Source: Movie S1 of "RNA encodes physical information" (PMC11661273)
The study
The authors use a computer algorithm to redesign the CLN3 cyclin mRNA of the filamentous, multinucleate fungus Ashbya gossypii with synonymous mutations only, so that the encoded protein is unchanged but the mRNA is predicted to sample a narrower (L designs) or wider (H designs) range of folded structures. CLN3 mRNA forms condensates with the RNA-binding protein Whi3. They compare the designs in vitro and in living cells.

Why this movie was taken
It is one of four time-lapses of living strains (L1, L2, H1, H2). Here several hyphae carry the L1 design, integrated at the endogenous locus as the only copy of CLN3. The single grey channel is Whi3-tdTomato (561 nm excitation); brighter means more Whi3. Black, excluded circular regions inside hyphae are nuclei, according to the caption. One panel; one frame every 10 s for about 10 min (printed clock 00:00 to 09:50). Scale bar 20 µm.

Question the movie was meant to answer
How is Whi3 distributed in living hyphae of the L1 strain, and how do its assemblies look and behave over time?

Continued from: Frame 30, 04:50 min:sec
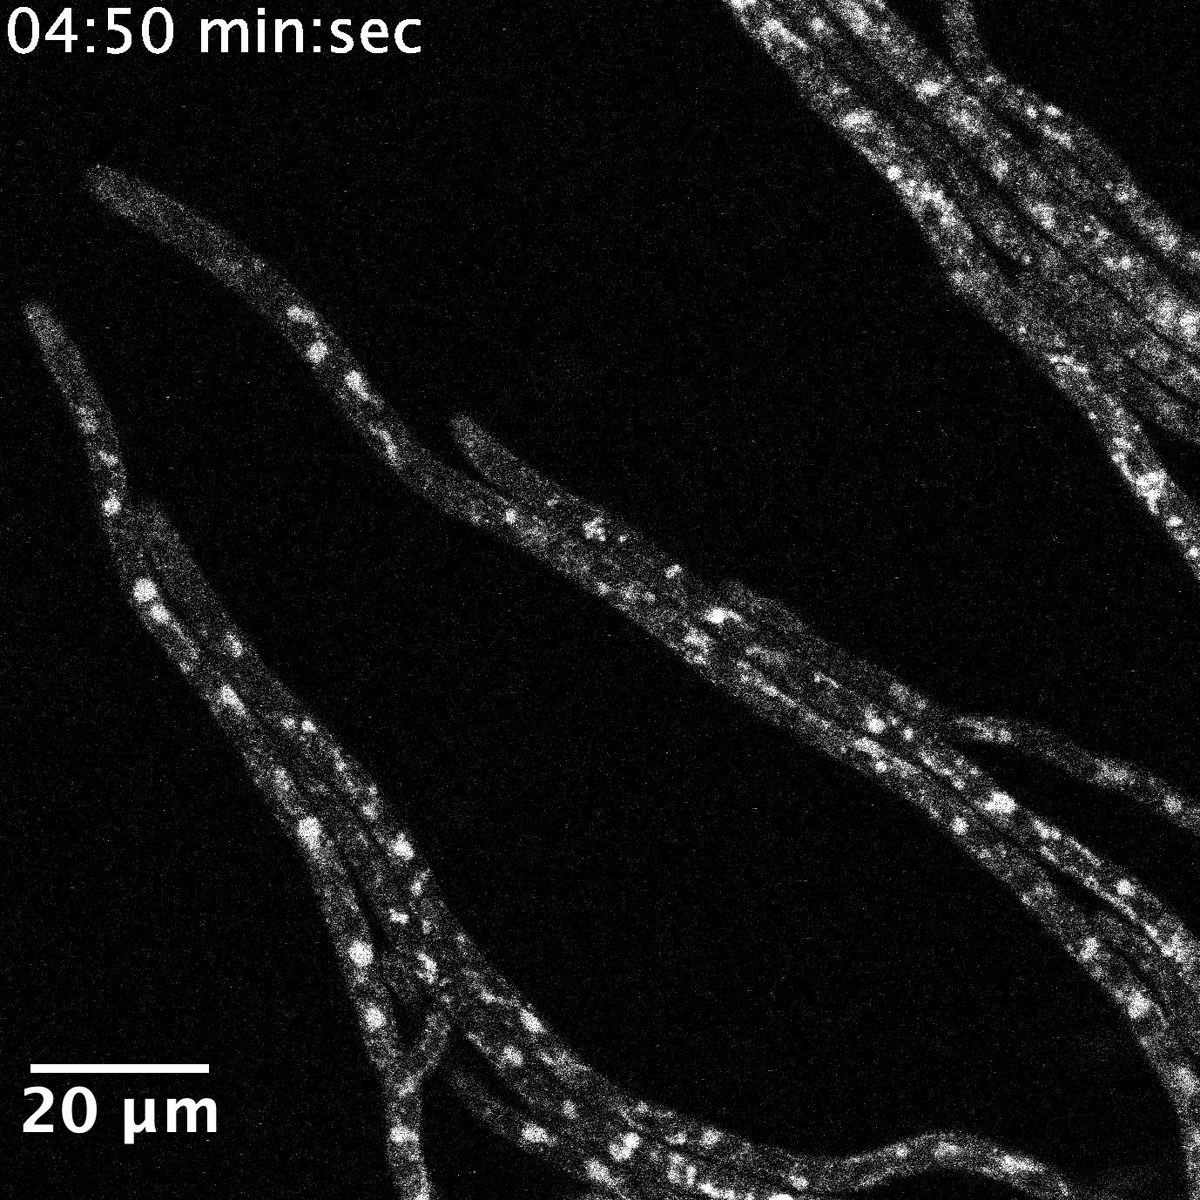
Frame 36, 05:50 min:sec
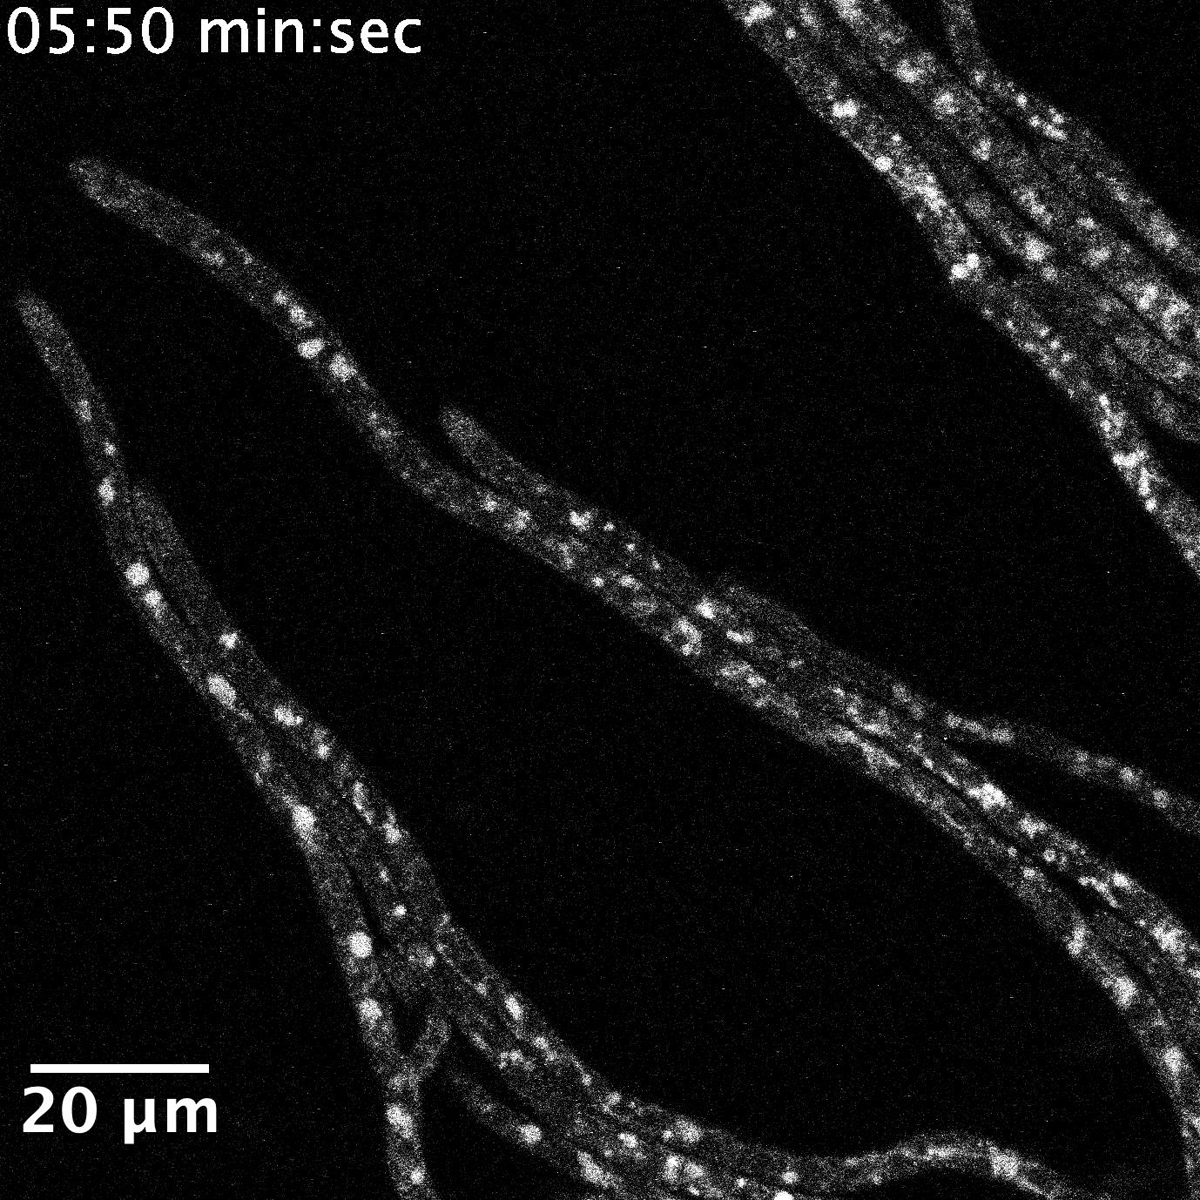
Whi3 bodies in this strain can touch without promptly merging. In the outer hypha of the upper-right bundle, scattered puncta and faint streaks are replaced by two bright bodies at the bend, clearly side by side by 05:40. They are still distinct 10 s later, with centres about 2 µm apart. Slow coalescence from viscous or partly arrested material would fit, but so would a small separation in depth, and 10 s is a short test. Parallel strands running up to the pair break into puncta by 05:50, so the threads here are also short-lived. Farther back in this hypha, a dense cluster opens into a crooked chain.

In the central bundle, a lumpy assembly now surrounds a dark space, the clearest ring so far, probably Whi3 around a nucleus, though a vacuole could look similar.

The left-hand pair travels about 1.9 µm while its tip advances about 1.2 µm, so the pair is gaining on the tip, and its members stay separate. The rear one is compact again, so its drawn-out shape was reversible or a change of focus.

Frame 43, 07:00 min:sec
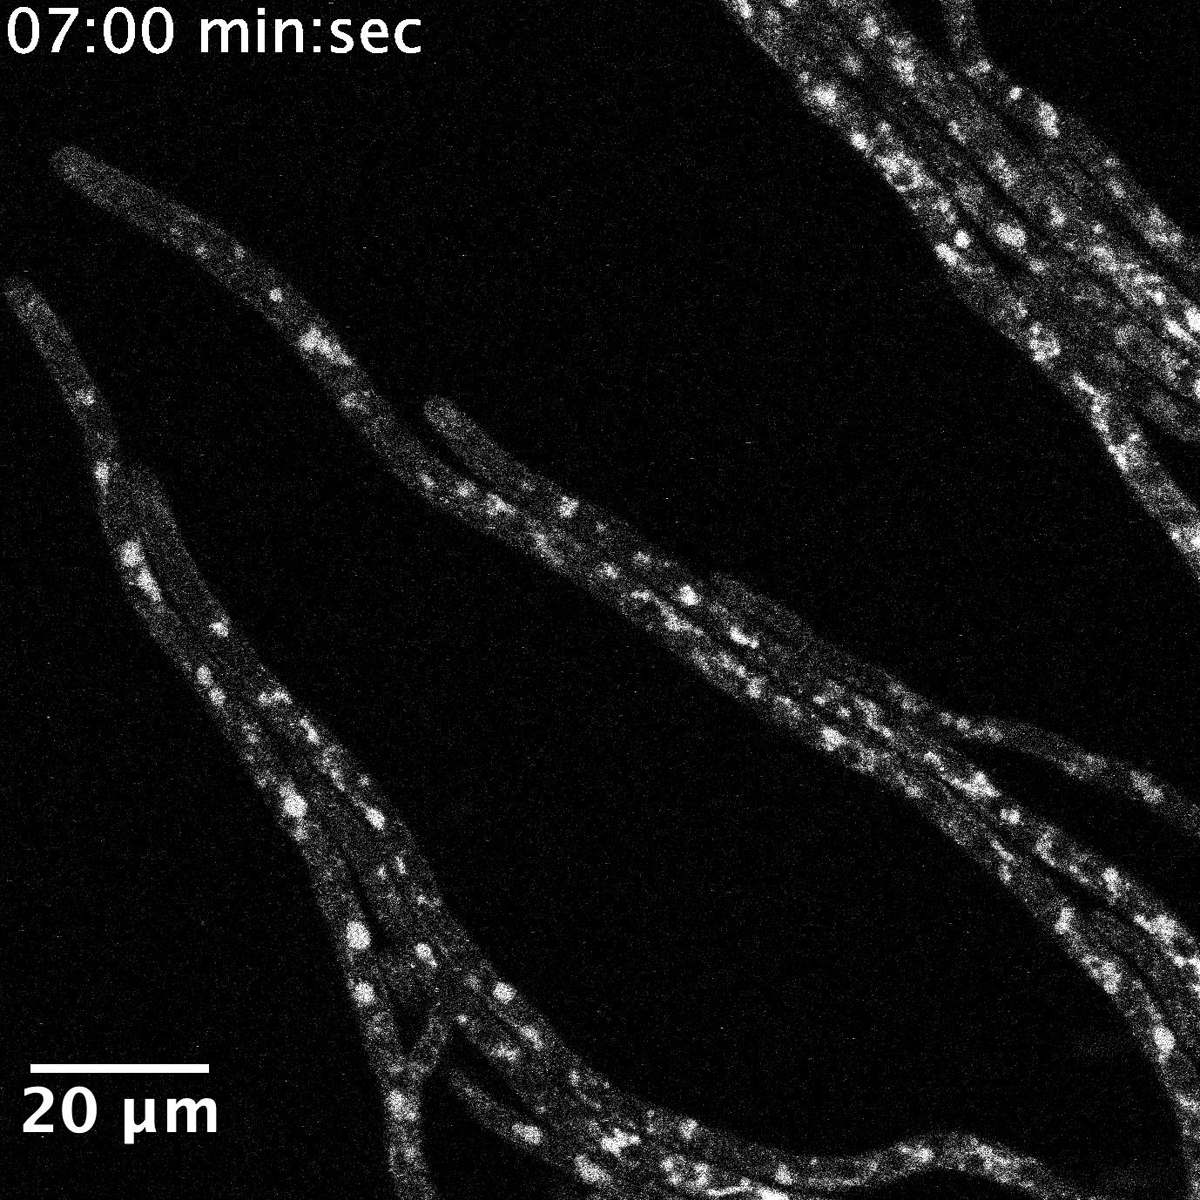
Two Whi3 bodies join behind the central tip and remain one mass, while other close neighbours stay distinct. The rear body has been closing on the one ahead; at 06:20 they are still separate, and by 06:30 they form a single lobed mass that persists at 07:00. The mass covers about the same area as the two together, so one has probably not just slipped behind the other. It has not rounded up after 30 s, which fits slow coalescence or adhesion better than fast liquid merging. The tip advances just over 2 µm meanwhile.

At the bend of the upper-right bundle, the two bodies stay side by side throughout and end about 2.3 µm apart, the outermost starting to draw out, so contact does not always lead to joining. Farther back in that hypha, the crooked chain straightens into a strand roughly 10 µm long by 06:50–07:00, probably under flow or along a membrane. The ring in the central bundle opens into an irregular strand; its nucleus may have moved on or left focus.

Near the branch point, a compact body bends into a hook at 06:40 and is compact again by 07:00. The left-hand pair moves forward about 2 µm and still shows two lobes.

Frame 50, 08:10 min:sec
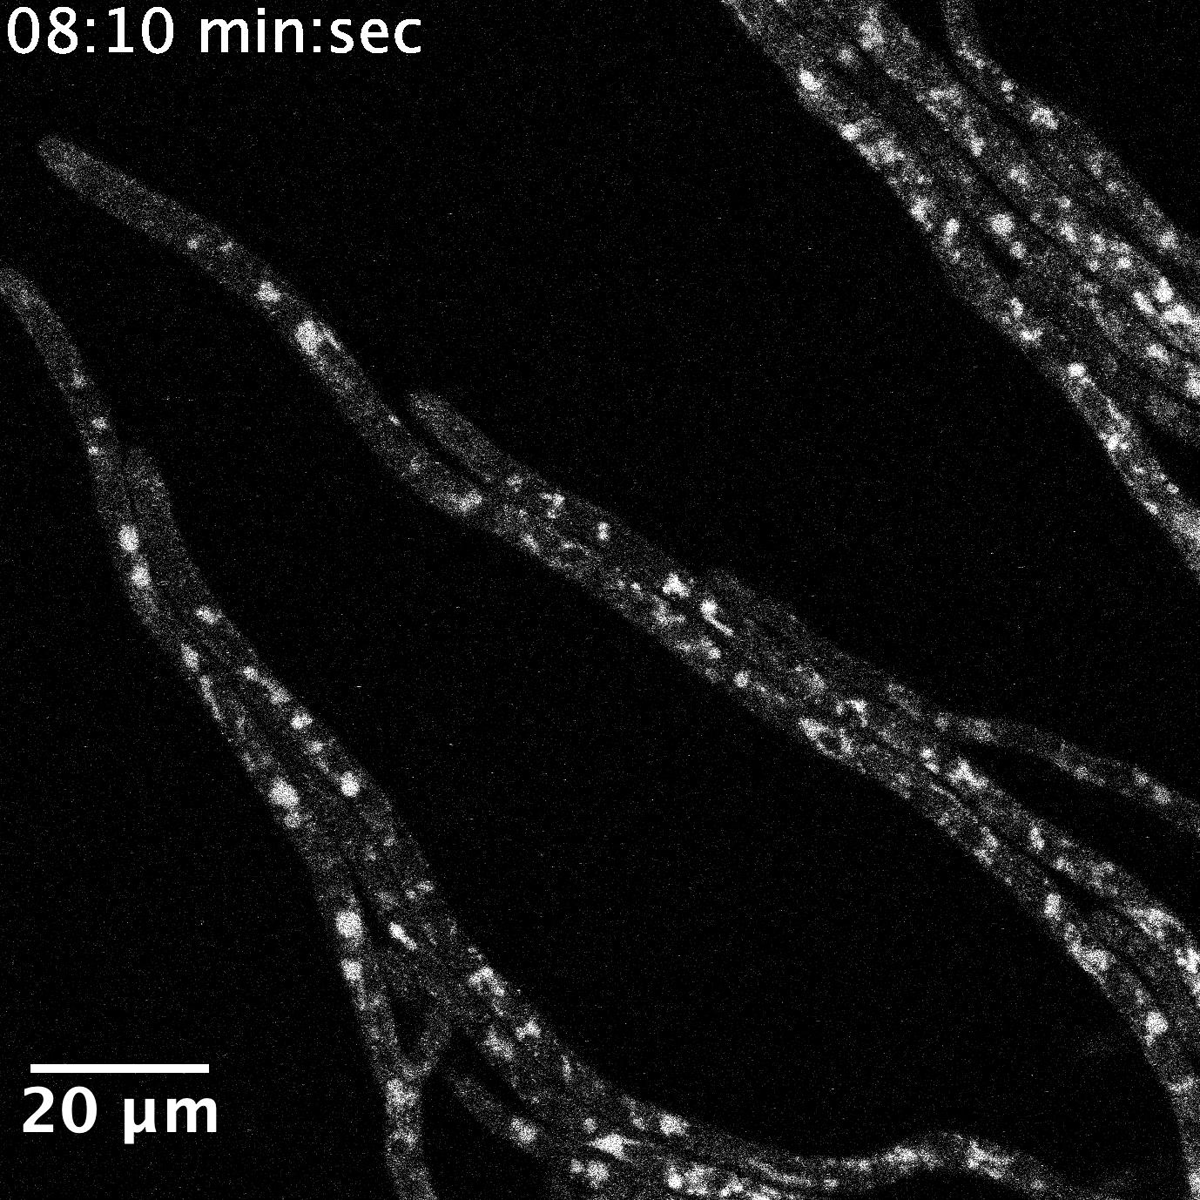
Whi3 bodies in this strain can exchange parts as well as join. At the bend of the upper-right bundle, the outermost body draws out and by 07:20 gives two, making a triangle of three. By 07:40 the inner two form a dumbbell, which shortens to one compact body by 08:00, while the third appears to move off toward the tip. Division followed by slow coalescence would fit. However, the compact body is no larger than a single partner and looks drawn out again at 08:10, so a part may have slipped out of focus. Farther back, the long strand breaks into a compact body and a shorter chain.

In the lower bundle, a many-lobed Whi3 mass becomes a hood with two arms around a dark space at 07:40, then a compact head trailing its arms by 08:10. Behind the central tip, which advances about 2 µm, the joined mass stays single and becomes a more compact body with a side arm, also along a dark space. Both may be material gathering while still held around a nucleus.

In the central bundle, a row of puncta compacts by 07:50, then trails a thin tail about 4 µm long; Whi3 there also rings a dark space. The left-hand pair is compact and still separate, about 4.2 µm apart.

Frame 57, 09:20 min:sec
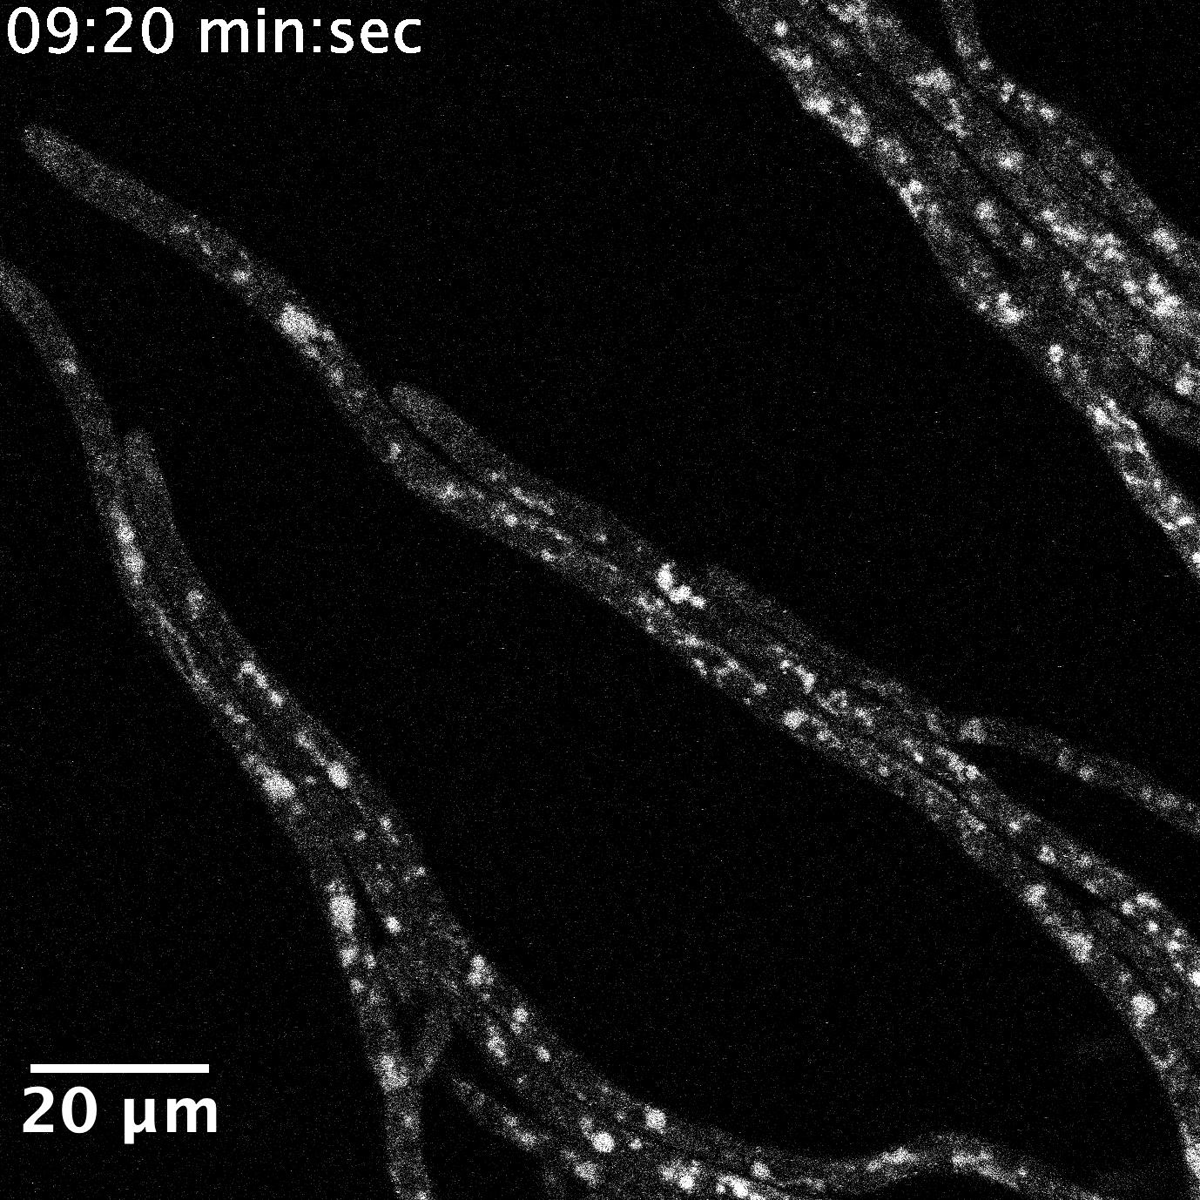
Whi3 bodies in this strain can round up as well as stay lobed, so local conditions probably set how far they relax. In the lower bundle, the body with arms loses one arm, and its last thin tail at 08:30 is replaced by a small separate punctum at 08:40. The body itself is nearly round by 08:50 and stays so. Surface tension acting once stretching stops, with the tail pinching off, would fit, although an arm leaving focus could look similar. In the central bundle, a tail also draws in, leaving a round body at 08:50, but this becomes lobed 10 s later. It closes on the body ahead, and they form a lobed cluster without rounding.

Whi3 also outlines larger spaces. In the central bundle a faint rim surrounds an oval about 7 µm long at 08:30–08:50, too long for a typical nucleus and more like a vacuole or ER. In the outer hypha of the upper-right bundle, beads give way to a mesh of strands bordering small dark spaces. Whi3 may be following ER or squeezed between organelles.

The central tip advances about 2 µm, and the joined mass behind it keeps pace, still single but lobed again. The left-hand pair narrows to about 3.2 µm, while thin parallel strands form behind it.

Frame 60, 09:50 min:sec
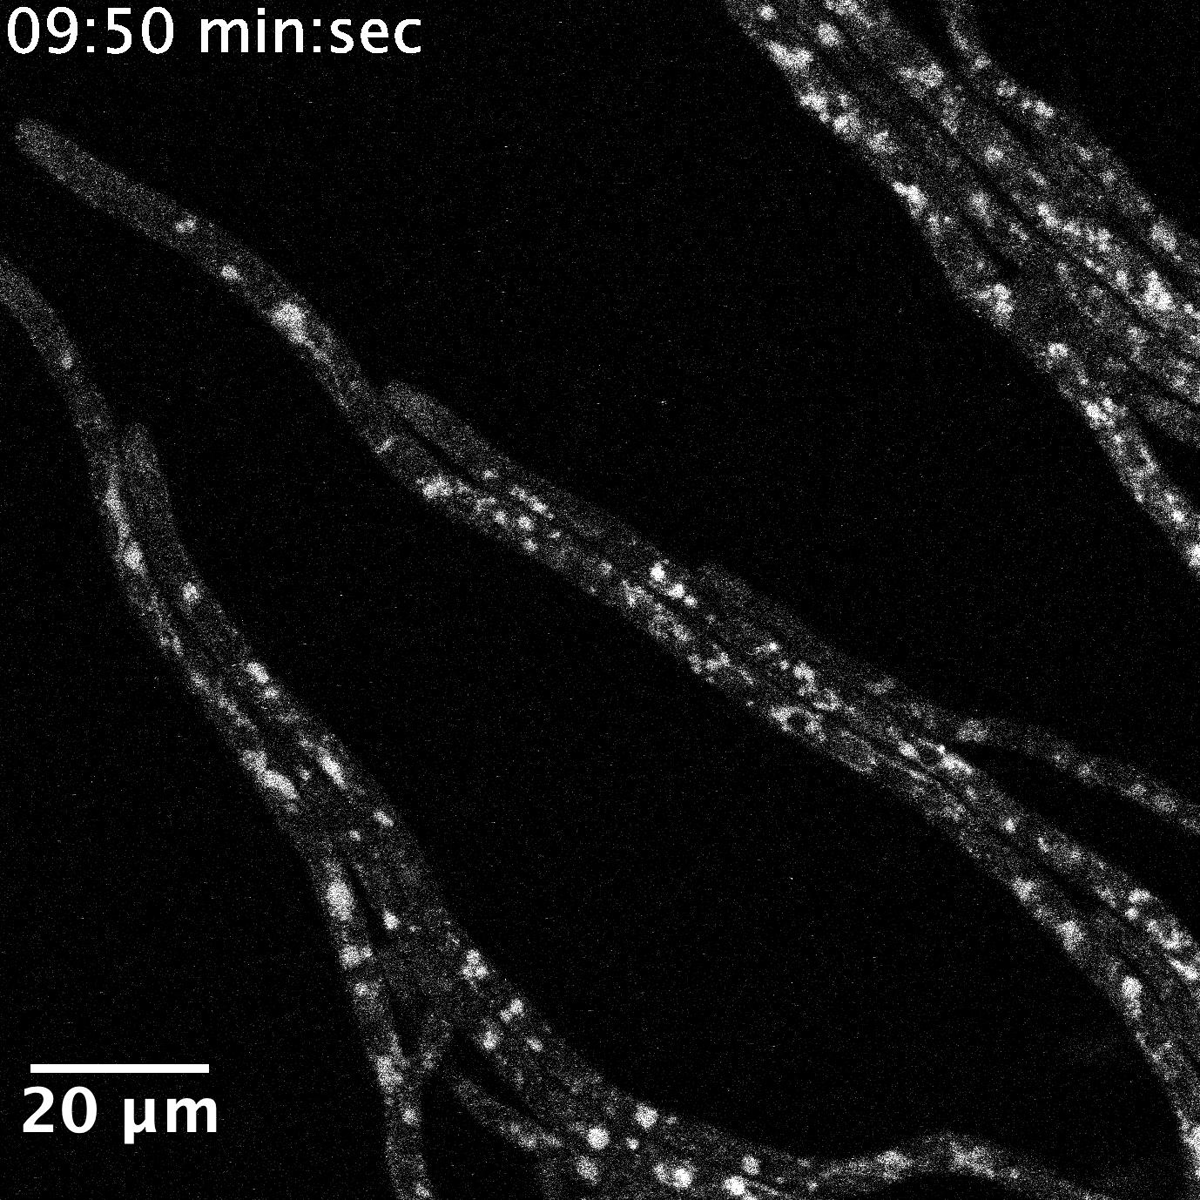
Whi3 in this strain both links reversibly and stays joined. The central-bundle cluster that formed by 09:20 begins to open, its last punctum separate by 09:30 and the row resolved by 09:50, so its parts were probably only weakly adherent or overlapping in depth. The mass behind the central tip, by contrast, is still single and lobed. In the left-hand pair, the front member draws out into a streak and the rear one stays compact. In the upper-right bundle a strand lies along a dark space until about 09:40 before most of the mesh gives way to beads. Lower-bundle bodies stay nearly round, so rounded and irregular assemblies coexist.

Whi3 also borders dark spaces in the central bundle. One ring, about 2 µm across inside, appears by 09:30 beside a compact body that had a similar ring at 08:10, and moves forward with it by about 1 µm; another is clear by 09:50. Nuclei carried by the cytoplasm would fit, whereas a fainter, larger oval could be a vacuole.

The central tip advances about 1 µm and remains diffuse. Overall, L1 Whi3 assemblies are deformable, with fast shape changes and only occasional, slow joining. Whether the L1 sequence causes this requires comparison with the other strains.

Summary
Whi3 is an RNA-binding protein that condenses with transcripts such as CLN3 and BNI1. In *Ashbya*, other work shows that these condensates are distinct and serve nuclear division and polarity, respectively, within a shared cytoplasm (PMC10667521). Throughout this movie, Whi3 is split between a dilute pool and many puncta, lobed bodies and threads. Growing hyphae carry them tipward: the central tip advances about 19 µm from 00:00 to 09:50, and long-lived bodies follow, though unevenly. The diffuse signal fades by roughly 40%, probably from bleaching.

Many assemblies change shape within tens of seconds. Puncta and threads interconvert around 01:50–04:50, and a body near the branch point bends and recovers (06:40–07:00). Contacts have mixed outcomes. Some neighbours stay distinct (05:40–07:00) or open again (09:20–09:50). Two bodies behind the central tip join by 06:30 into a mass that is still single, but lobed, at 09:50. A many-lobed body in the lower bundle draws together and is nearly round from 08:50. Whi3 also borders dark spaces, probably nuclei (05:50, 08:10, 09:50). Flow, crowding by organelles and perhaps ER contact probably deform assemblies that adhere and relax slowly. A single focal plane leaves rotation or movement in depth as alternatives.

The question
The movie answers this largely for one strain. Distribution is clear: Whi3 assemblies are abundant in older segments and scarce behind leading tips (00:00, 09:50). They are mainly discrete bodies: small puncta, lobed clusters (00:00), strands (02:50, 04:50), partial rings (08:10, 09:50) and some nearly round bodies (09:50). They persist, travel and change shape quickly, and occasionally join over minutes. This is compatible with viscous, weakly adherent or partly arrested assemblies, but does not measure material state.

The companion movies give a first comparison. L2 also shows compact bodies, whereas H1 and H2 show a fine mesh around dark spaces with few compact bodies; by one common threshold, bright assemblies hold about 40–50% of hyphal Whi3 signal in L1 and L2 and about 10–20% in H1 and H2. That fits an effect of RNA structure, but there is one movie per strain, with different framing and no wild type. CLN3 RNA is unlabelled, so some assemblies may contain other transcripts.

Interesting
1. The assembly-poor tip zone is maintained during growth. The first distinct assemblies stay roughly 19–23 µm behind the central tip. Rapid new cytoplasm, local dissolution or nuclear position could set this distance. The zone is fairly certain in this hypha; its cause is not. Image nuclei, BNI1 and CLN3 RNA together, and slow growth.

2. Whi3 bodies in one hypha travel at different speeds, which brings some together. Behind the central tip, from 00:00 to 05:50, the body that is later caught moves about 10 µm and the one behind it about 14 µm; they then join. In the left-hand bundle, from 02:50 to 08:10, a large body near the branch moves about 6 µm, while the smaller one behind it and the pair far ahead move 8–9 µm. Anchoring, size or attachment to nuclei could explain the lag. Confidence is moderate, because only a few bodies were followed. Track inert particles and nuclei, with and without microtubule disruption.

3. Round bodies, beads and net-like strands coexist in one strain (09:20–09:50). Local membranes, crowding or RNA composition may shape Whi3 alongside CLN3 sequence. Coexistence is fairly certain; the cause is a guess. Use fast volumetric imaging with ER and RNA markers, plus FRAP of each class.

